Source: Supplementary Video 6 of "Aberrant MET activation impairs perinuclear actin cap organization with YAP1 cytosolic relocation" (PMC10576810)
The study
The authors use LoVo human colorectal cancer cells, which naturally carry an uncleaved MET receptor that is constitutively phosphorylated without ligand (called MET+). They compare them with LoVo cells in which MET was knocked out by CRISPR/Cas9, looking at actin organisation, nuclear shape, cell shape and migration.

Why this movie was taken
It is a representative recording from the random-motility experiment and shows the unmodified MET+ cells; matching movies show the other genotypes. Cells were seeded in full medium in 96-well plates and left for 12 h before imaging began. Imaging is Phasefocus Livecyte quantitative phase (ptychographic) imaging at 10X: label-free, with no fluorescent marker; in the greyscale image cells appear bright on a dark background. It is a single panel. Cells were followed for more than 48 h, with images every 1-4 h (the Methods say every 4 h); the exact interval for this file is not given. Many file frames are repeats (about 43 distinct of 175). No clock or scale bar is apparent in the frames supplied.

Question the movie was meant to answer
How do individual MET+ cells move, and what shape do they have, during unstimulated migration over about two days?

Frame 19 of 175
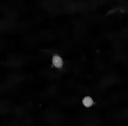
These are LoVo colorectal cancer cells, sparse enough to move as individuals. Their MET receptor stays uncleaved yet is phosphorylated without HGF, so the pathway that normally waits for ligand to trigger scattering is already on. In other cells, MET signals through PI3K, Ras and Rac-type GTPases to drive actin protrusion and adhesion turnover. Here the study asks whether MET also shapes the actin cap, the contractile cables over the nucleus that tie it to focal adhesions and can influence YAP1. With no added stimulus, the movie tests how far that constitutive signal carries a cell and what shape it takes; actin, MET and YAP1 themselves are not visible.

The two cells have just drawn apart. They came almost into contact in the opening images, then the rounder one, still until then, moved nearly two diameters and about one more in successive images, leaving its neighbour between four and five diameters behind. Both remain compact and little spread, despite at least 12 h on the plate. Phase signal tracks thickness and dry mass, so their brightness means each cell's mass is piled up rather than flattened. The slower cell is oval and grainy, with a short projection at its side and faint wisps near both ends, probably thin protrusions or retraction fibres, a first hint of polarity. The mover is nearly spherical with one tiny projection. Such long steps without spreading could be weakly adhesive crawling or passive drift, and its roundness could still precede division or death.

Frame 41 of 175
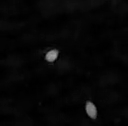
Both MET+ cells are displacing, probably crawling, but neither holds a direction, so constitutive MET signalling is accompanied here by motility with little persistence. One cell goes about a body length away from its neighbour, pauses, then turns back and swings its long axis round. The other steps out, returns almost to its start, then moves out again, ending less than a body length from where it began. Their paths differ while a background speck stays fixed, ruling out stage drift.

The round cell of the earlier note was neither dividing nor dying: it elongated, rounded again as it made its second outward move, then re-spread into a dimmer, thinner spindle and stayed put. Both cells also gain roughly a quarter in total phase signal, a proxy for dry mass, so they are growing interphase cells. Probably actomyosin contraction released the rounding cell's adhesions and shifted the body before new adhesions anchored it at both ends. Its small projections appear at the front or the rear, so they do not reliably predict direction. Neither cell forms a broad, visible lamella, though very thin sheets could escape detection.

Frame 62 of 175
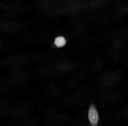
The two cells now show opposite sides of a trade-off between adhesion and displacement. The upper cell gives up its oval shape and becomes a brighter sphere, its mass drawn up off the substrate. It then covers over two body lengths in one recorded step, swings sideways, and comes back in shorter steps. A faint tag trails during the return, probably a retraction fibre. Weak adhesion with cortical contraction could explain this rounded, erratic travel, but passive drift of a loosely held cell is also possible. It stays round over several images, hours at the stated interval, without dividing, while its total phase signal rises by about a fifth. Mitosis is short, about 45 min on average across mammalian cell lines [PMC5077699], and mitotic arrest stops growth [PMC6534395], so this is a growing interphase cell that has lost its spread shape.

The spindle cell hardly moves, then rounds as it shifts to the field edge, partly out of view. It re-spreads near its former site with grainier internal texture, perhaps nuclear detail. It comes back with its full phase signal rather than half, so it did not divide out of view; this repeats its earlier round-and-re-anchor cycle.

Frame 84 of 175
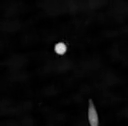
The two MET+ cells move further apart in behaviour: one stays anchored and extends, while the other stays rounded and wanders. The lower cell's body keeps its place as the end facing its neighbour draws out into a tapered process, mostly early in the interval, and its tip then barely moves. This is probably actin-driven extension held by adhesions, polarity without translocation, though its far end reaches the field edge.

The upper cell steps sideways by nearly a body length, slows through several images, then makes two larger moves and finishes only about half a body length from where it began. Its faint tag shifts around the perimeter, sometimes on the advancing side, so my earlier retraction-fibre reading looks doubtful; rolling on loose contacts, or a mobile bleb or attached fragment, fits better. It neither divides, shrinks nor fragments, and its total phase signal rises by nearly another fifth. A cell that keeps accumulating dry mass is alive and making biomass, so poor adhesion in interphase explains the rounding better than mitotic arrest or loss of viability.

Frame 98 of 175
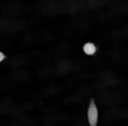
The rounded MET+ cell now travels further while still turning, so lack of spreading has not stopped it moving. It covers more than a body length obliquely, about one more sideways, backs up half a length, then makes another long oblique step, ending over two diameters from its start; it never stays put between recorded images. Its outline becomes briefly angular on the sideways step, with faint projections mostly on the leading side. These are probably small protrusions or blebs testing the substrate, with too little adhesion to flatten the cell, though passive drift could still contribute.

The spindle cell stays anchored: its process advances slightly, then slips back and sharpens as the long axis swings upright. Adhesion and tension are probably being rebalanced rather than moving the body.

A third bright, compact cell appears at the field edge between the last two images, pointed end facing inward. Its entry coincides with the rounded cell's last big step, so shared fluid motion is possible, but one sighting cannot show it or reveal whether the point leads.

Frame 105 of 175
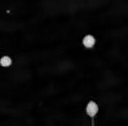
The spindle cell leaves its anchored state and contracts. Its rear narrows first while its front tip holds, then its body thickens and brightens, the front process shortens, and the mass centre shifts toward the rounded cell. A thin tail still runs beyond the field edge. Actomyosin tension is probably drawing the cell body in while a rear adhesion holds that tether. This resembles its earlier rounding cycles, but preparation for mitosis is also possible, since dividing cells can round up and leave retraction fibres.

The third cell moves inward in two steps, so its pointed end did face the way it was going. That point is gone by the second step, when the cell is almost spherical.

The rounded cell goes about two-thirds of a diameter obliquely, then partly returns sideways. Its faint projections mostly trail or lie to one side, so my suggestion that they probe ahead is weakened. These two cells shift in different directions at each step, which argues against uniform fluid drift, though not against local drift of loosely held cells.

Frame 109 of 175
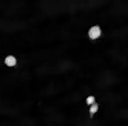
The spindle cell has most likely divided. In a single recorded step its body is replaced by two smaller, thicker bodies that still touch, with similar outlines and together roughly the mother's bulk. Shrinkage into many uneven pieces would suggest apoptosis, but two intact bodies favour mitosis, although the step skips the cleavage itself and any remaining midbody is unresolved. The contraction I called probable body traction now looks more like mitotic rounding.

The daughters lie nearly along the mother's long axis. In other cells, retraction fibres help orient the spindle, so the tail may have guided this division. It no longer reaches the field edge; a short, grainy stub remains on the far daughter, which is longer and dimmer than its compact sister and perhaps beginning to spread.

The rounded cell moves nearly a diameter obliquely away from the pair, with a small point on its leading side, so its projections remain inconsistent guides. The third cell moves nearly half a diameter further inward, still round.

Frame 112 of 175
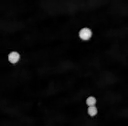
The two daughters now match, which strengthens the reading of a symmetric division over apoptosis: both are intact, round, nearly equal in size and similarly grainy, and they still press together at a short interface. Each is wider and dimmer than the compact sister was one recorded step ago, so their mass is probably less piled up as mitotic cortical tension relaxes, though some swelling could contribute. The far daughter has lost its stub and become rounder, so my suggestion that it was starting to spread was premature; it more likely withdrew the remnant of the tail. Continued contact could reflect an unsevered midbody or cell–cell adhesion, neither resolved here.

The long-rounded cell moves about three-quarters of a diameter sideways, abandoning its last heading. Its point disappears and it becomes a smoother sphere, thickest at the centre, so it is still not spreading. The third cell moves a little less than half a diameter toward it, while the daughters hardly shift, again arguing against uniform drift.

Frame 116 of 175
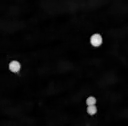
The two daughters stay together and draw slightly closer: the near one holds its place while its sister shifts about an eighth of a diameter toward it and loses its slightly tapered far end. Probably cell–cell adhesion, perhaps cadherin-based, or a persisting midbody bridge keeps them joined while cortical tension rounds them. Neither has re-spread or moved away, so constitutive MET signalling has not scattered this pair so far.

The long-rounded cell crosses nearly a full diameter obliquely and becomes slightly oval, but stays thickest at its centre, so deformation has not become spreading. The third cell turns from its inward path, travelling about three-quarters of a diameter almost at right angles to it. A faint wisp now lies on its leading side, possibly a small protrusion or a loose fragment. Both travellers share part of their direction, so fluid drift may contribute; I gave the stationary daughters too much weight against drift, since adhesion to the substrate could hold them still.

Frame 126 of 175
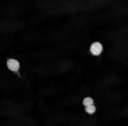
The third cell is now gripping the substrate and polarising. It changes from a round body to a dimmer, flatter oval with thin processes at opposite ends, moves about half a diameter toward the longer one, then reverses a little further. That process shortens and re-extends while its tip stays nearly fixed, so it is probably an adhesive tether along which actomyosin pulls the body back and forth. The earlier wisp was therefore probably a cell process, not a loose fragment.

The long-rounded cell goes about one diameter out, returns almost fully, then continues about two-thirds of a diameter beyond its start. Its small point vanishes and its central thickness peak softens, but it has not spread. In the last step it and the third cell move in nearly opposite directions, weakening uniform drift.

The daughters pivot around their contact, edge closer and shift slightly together. Their persistent contact probably reflects cell–cell adhesion, although an unresolved midbody remains possible; constitutive MET signalling still has not separated them.

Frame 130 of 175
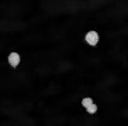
The third cell has let go of its tether. In a single recorded step the long process withdraws to a short stub, and the body moves a little less than half a diameter away from the old anchor with the stub trailing. Probably the adhesion at the tip failed or was disassembled and contraction reeled the process in, so the grip I described was transient. The cell stays oval, keeping some polarity.

The long-rounded cell moves nearly a diameter obliquely. It becomes larger in outline, slightly dimmer and teardrop-shaped, with its blunt point also at the rear. This may be slight flattening with a late-releasing rear contact, but one image cannot establish spreading. Both travellers share much of their direction, so fluid drift pulling on loosely held cells could also give trailing points.

The daughters pivot about 20 degrees around their contact and settle marginally closer, with a less distinct seam. This fits a maintained, perhaps tightening cell–cell adhesion, still without scattering.

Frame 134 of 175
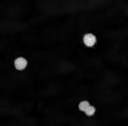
The third cell gives up its remaining polarity. In one recorded step it resorbs the stub, turns from oval to nearly spherical, and moves a little over half a diameter sideways and partly back toward its former anchor. Probably cortical actomyosin tension, no longer opposed by a tip adhesion, rounded it. Rounding before division is possible too, but this cell was round earlier without dividing.

The long-rounded cell becomes smaller in outline, rounder and brighter at its centre, so the slight flattening I suggested was not the start of stable spreading. It moves only about a quarter of a diameter. A faint wisp near its former blunt point may be a retraction fibre.

The daughters shift together by roughly a third of a cell diameter and pivot another 10–15 degrees without separating, so their contact survives movement. They and the long-rounded cell share a direction, but the third cell does not, so local drift remains possible and uniform drift unlikely.

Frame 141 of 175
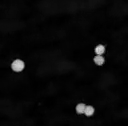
The long-rounded cell has most likely divided. In one recorded step its single sphere gives way to two grainy bodies pressed along a seam, each drawn out into a tapered outer end; they share its phase signal almost equally, and the total is conserved, as expected of two daughters. By the next step both are compact spheres joined at a narrow contact, and the pair has moved about one and a half daughter diameters and swung nearly upright. Probably the daughters spread briefly after cleavage, then cortical actomyosin tension rounded them as adhesions failed. The narrow contact could be a midbody bridge or cell–cell adhesion.

This mother accumulated about three quarters more phase signal while round, and mitotic arrest stops growth [PMC6534395]. Most of its rounded phase was therefore interphase growth with poor adhesion, not mitosis; only its very end can have been mitotic, and nothing in its outline marked that entry.

The older daughters keep pivoting and move slightly apart, their notch deepening, but still touch. The third cell stays round and shifts little. Constitutive MET signalling has therefore not prevented proliferation, nor yet scattered either pair.

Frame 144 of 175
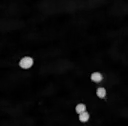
The younger daughters have let go of each other, the first separation of sister cells in this movie. In one recorded step a clear gap of nearly half a cell diameter opens where they met at a narrow contact, probably because the midbody was severed or cell–cell adhesion gave way; only a faint haze lies in the gap, so a thin bridge could persist. Both also travel about two and a half to three diameters toward the older pair, so they probably moved while still linked, or were carried together while weakly attached. The daughter with more phase signal stays on the far side from the older pair, so the pair most simply kept its order; the wisp now on the other daughter's outer side is then probably a new retraction fibre or protrusion. Neither has spread, so this is not clearly MET-driven scattering.

The older daughters remain joined: one holds its place while its sister swings about 50 degrees around it, suggesting a firm substrate anchor and a flexible junction. The third cell moves two-thirds of a diameter, becoming oval with a blunt rear point, perhaps regaining polarity.

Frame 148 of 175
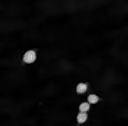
The four daughter cells are now gathering rather than scattering. In one recorded step the nearer younger daughter travels about one diameter and meets the older pair at a narrow contact, the first visible meeting of non-sister cells. Adhesion may capture it there, but mere abutment is possible. Its sister moves almost twice as far in the same direction, yet the gap between them hardly changes. Their shared heading, with faint wisps trailing, fits crawling with rear retraction fibres, local drift of weakly held cells, or an unseen tether.

The older sisters move apart by about a sixth of a diameter and pivot another 30–35 degrees, the near one shifting toward the newcomer. Their seam narrows to a waist, so adhesion or an unresolved midbody is probably under more tension.

The third cell moves half a diameter the opposite way, arguing against uniform drift. It carries wisps at opposite ends, perhaps retraction fibres, and a bright off-centre streak. Mitotic chromatin or a local thickening could produce the streak; one image cannot decide.

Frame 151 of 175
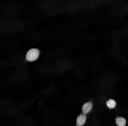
The gathering has come undone: the younger daughters have left the older pair, so the contact between non-sisters was at most weak adhesion. In one recorded step both travel about three diameters along nearly the same path, assuming they kept their order, and the gap between them widens. Moving so far together while round suggests loosely held cells carried by local flow at least as much as crawling. One is now smaller in outline and much brighter, so its mass is more piled up, probably by cortical contraction with little adhesion.

The older sisters stay behind, stretched but joined by a narrow neck. Both become longer and dimmer, with clearer internal texture, and the near one gains a point on the side the newcomer left. They are probably beginning to flatten and pull against their junction, although the departing cell could have drawn out that point.

The third cell shifts only a quarter diameter and becomes more oval. Its streak gives way to fainter paired streaks; chromosome separation is possible, but internal nuclear structure could look similar.

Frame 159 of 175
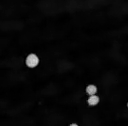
The older sisters first pull harder against their junction: they lengthen into spindles, their centres move about a quarter further apart, and the neck between them thins to a thread. Actomyosin traction from opposed outer adhesions probably stretches whatever midbody or cell–cell adhesion still joins them. Meanwhile the bright younger daughter travels over two diameters away from its sister, which almost leaves the field, so the younger siblings are dispersing.

In the second recorded step two round cells touch at a narrow contact. They may be the older sisters, rounded and recoiled after losing their outer grip. But shorter paths would result if the neck broke and the near sister met the bright daughter, and the pair's unequal phase signal, one cell about a seventh heavier, matches those two cells slightly better than the nearly equal older sisters. Two cells at the field edges fit either reading, so neither separation nor a new contact is established.

The third cell rounds further and moves less than half a diameter, without dividing. Its paired streaks therefore probably did not mark chromosome separation; internal nuclear structure fits better.

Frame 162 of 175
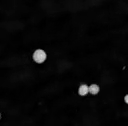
The touching cells hold together while turning about each other, so their contact is more than a brief collision. In one recorded step the pair's axis swings by roughly 80–90 degrees while the centres stay almost the same distance apart. Matched by texture and phase signal, the rounder, dimmer, lighter cell shifts only about a quarter of a diameter while the brighter oval one swings around it. This suggests one loose substrate anchor and a flexible junction, from cell–cell adhesion or, if they are sisters, a midbody bridge. The older sisters pivoted similarly, but these two differ more in phase signal than those sisters did, which fits a newly adhering non-sister at least as well; their identity remains open.

The third cell moves about 0.6 diameter obliquely and becomes nearly spherical, losing a blunt corner on its leading side. A small bright spot persists within it without division, fitting nuclear structure or local thickening. One edge cell comes further into view; another disappears. No visible cell has re-spread, so the cells combine continued displacement with weak substrate adhesion, and passive drift may contribute.

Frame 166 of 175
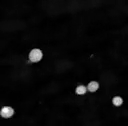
The paired cells are loosening their contact without clearly parting. In one recorded step their centres move about a fifth further apart and their axis turns only 10–15 degrees, leaving a faint haze in a narrow gap. A stretched midbody or thin adhesive strand could still join them. Both stay round, so active traction is not evident.

The third cell shifts about a quarter of a diameter, with a new wisp partly on its leading side, either a small protrusion or an attached fragment. One edge cell moves inward about a diameter, still round. A similar-looking loose fragment travels about three cell diameters in roughly that direction while a faint background speck barely shifts. If it is the same fragment, this supports local flow that weak adhesions only partly resist.

The cell at the opposite edge moves inward against that direction and carries a very bright off-centre mass. Condensed chromatin from mitosis or death, or a smaller cell on or inside it, is possible; one image cannot decide.

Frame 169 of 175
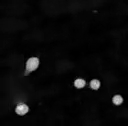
The third cell is polarising again and probably crawling. In one recorded step it changes from a near-sphere to a teardrop and moves about two-thirds of a diameter, with a broad, thin process roughly leading. The process sits where the wisp was, so that wisp was more likely an early protrusion than an attached fragment. Probably actin assembly extends it and new adhesions let actomyosin pull the body after it. A loose fragment, if it is the same one, travels the opposite way, so local flow is a weaker explanation here.

The paired cells move about a fifth further apart, opening a gap of about a third of a diameter. Their contact has probably failed, although a fine strand could persist; both stay round, so active traction remains doubtful.

The cell with the bright mass moves about a diameter inward without dividing. The mass persists but is dimmer and more diffuse, and the margin beside it is ragged and hazy. Blebbing, early death or mitotic chromatin remain possible. The opposite edge cell hardly moves.

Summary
LoVo cells carry a MET receptor that is active without ligand, and MET signalling in other cells drives protrusion and adhesion turnover. Over the movie these MET+ cells cycle between brief anchorage and rounded, weakly attached displacement, probably as actomyosin contraction and adhesion trade dominance, while they keep growing and dividing. The file holds 49 distinct images; if they span just over two days they are about an hour apart, but the interval is not stated, so I give times as frames.

The two starting cells nearly touch at frame 12 and part by 19; by 41 both move but often turn back. From about 48 one stays round and wanders, while by 84 the other has extended an anchored process. That spindle cell rounds at 105, still tethered by a tail, and has probably divided by 109. Its daughters pivot in contact until at least 151. A third cell grips, then releases, a tether (126–130). The long-rounded cell probably divides by 137, and its daughters part by 144. They gather at the older pair at 148, one touching it, then leave by 151. At 169 the third cell is a teardrop with a process roughly leading; by 173 it has moved that way and is round again.

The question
The movie answers this partly. Shape is clear: cells are mostly compact and round or oval (19, 105, 148, 173), with occasional spindles, teardrops and tapered tethers (84, 126, 169). None shows a broad lamella, though very thin sheets could be missed. Movement is intermittent, with reversals and little persistence (41, 84, 98).

How cells move is less clear. The third cell's tether and late leading process suggest active crawling (126, 169), but the longest shifts occur in round cells and may include local flow (144, 151). Unknown interval and scale prevent speeds, identities are uncertain from 159, and few cells were followed. In the companion recordings, MET-knockout and TPR-MET cells more often spread or draw out long tails, so roundness here is not simply how all these lines look; single fields cannot assign the difference to MET.

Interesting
First, one cell stays round from about frame 48 until it divides by 137, yet its total phase signal, a dry-mass proxy, rises steadily, by about three quarters from 44 to 134. Mitosis averages about 45 min in mammalian lines [PMC5077699] and mitotic arrest stops growth [PMC6534395], so this is most likely interphase growth without spreading. I am confident of the rounding, growth and division; weak adhesion as the cause is a guess. A FUCCI reporter would confirm the cell-cycle phase, and stronger matrix coating would test adhesion.

Second, sisters stay together and pivot through many images (109–151) despite active MET, so MET activity need not scatter them promptly. Contact is clear; whether cadherin or a persistent midbody holds it is a guess. Image E-cadherin and midbody markers, sever the bridge by laser, and compare MET-knockout sisters.

Third, the tethered cell's daughters first lie nearly along its former long axis (105–109), as if its tail had guided spindle orientation; in other cells, edge retraction and the cortex at retraction fibres correlate with the spindle axis [PMC4910015]. Confidence is low: it is one division, and cleavage was missed. Image the spindle with labelled tubulin every few minutes, on micropatterns or after cutting the tail.

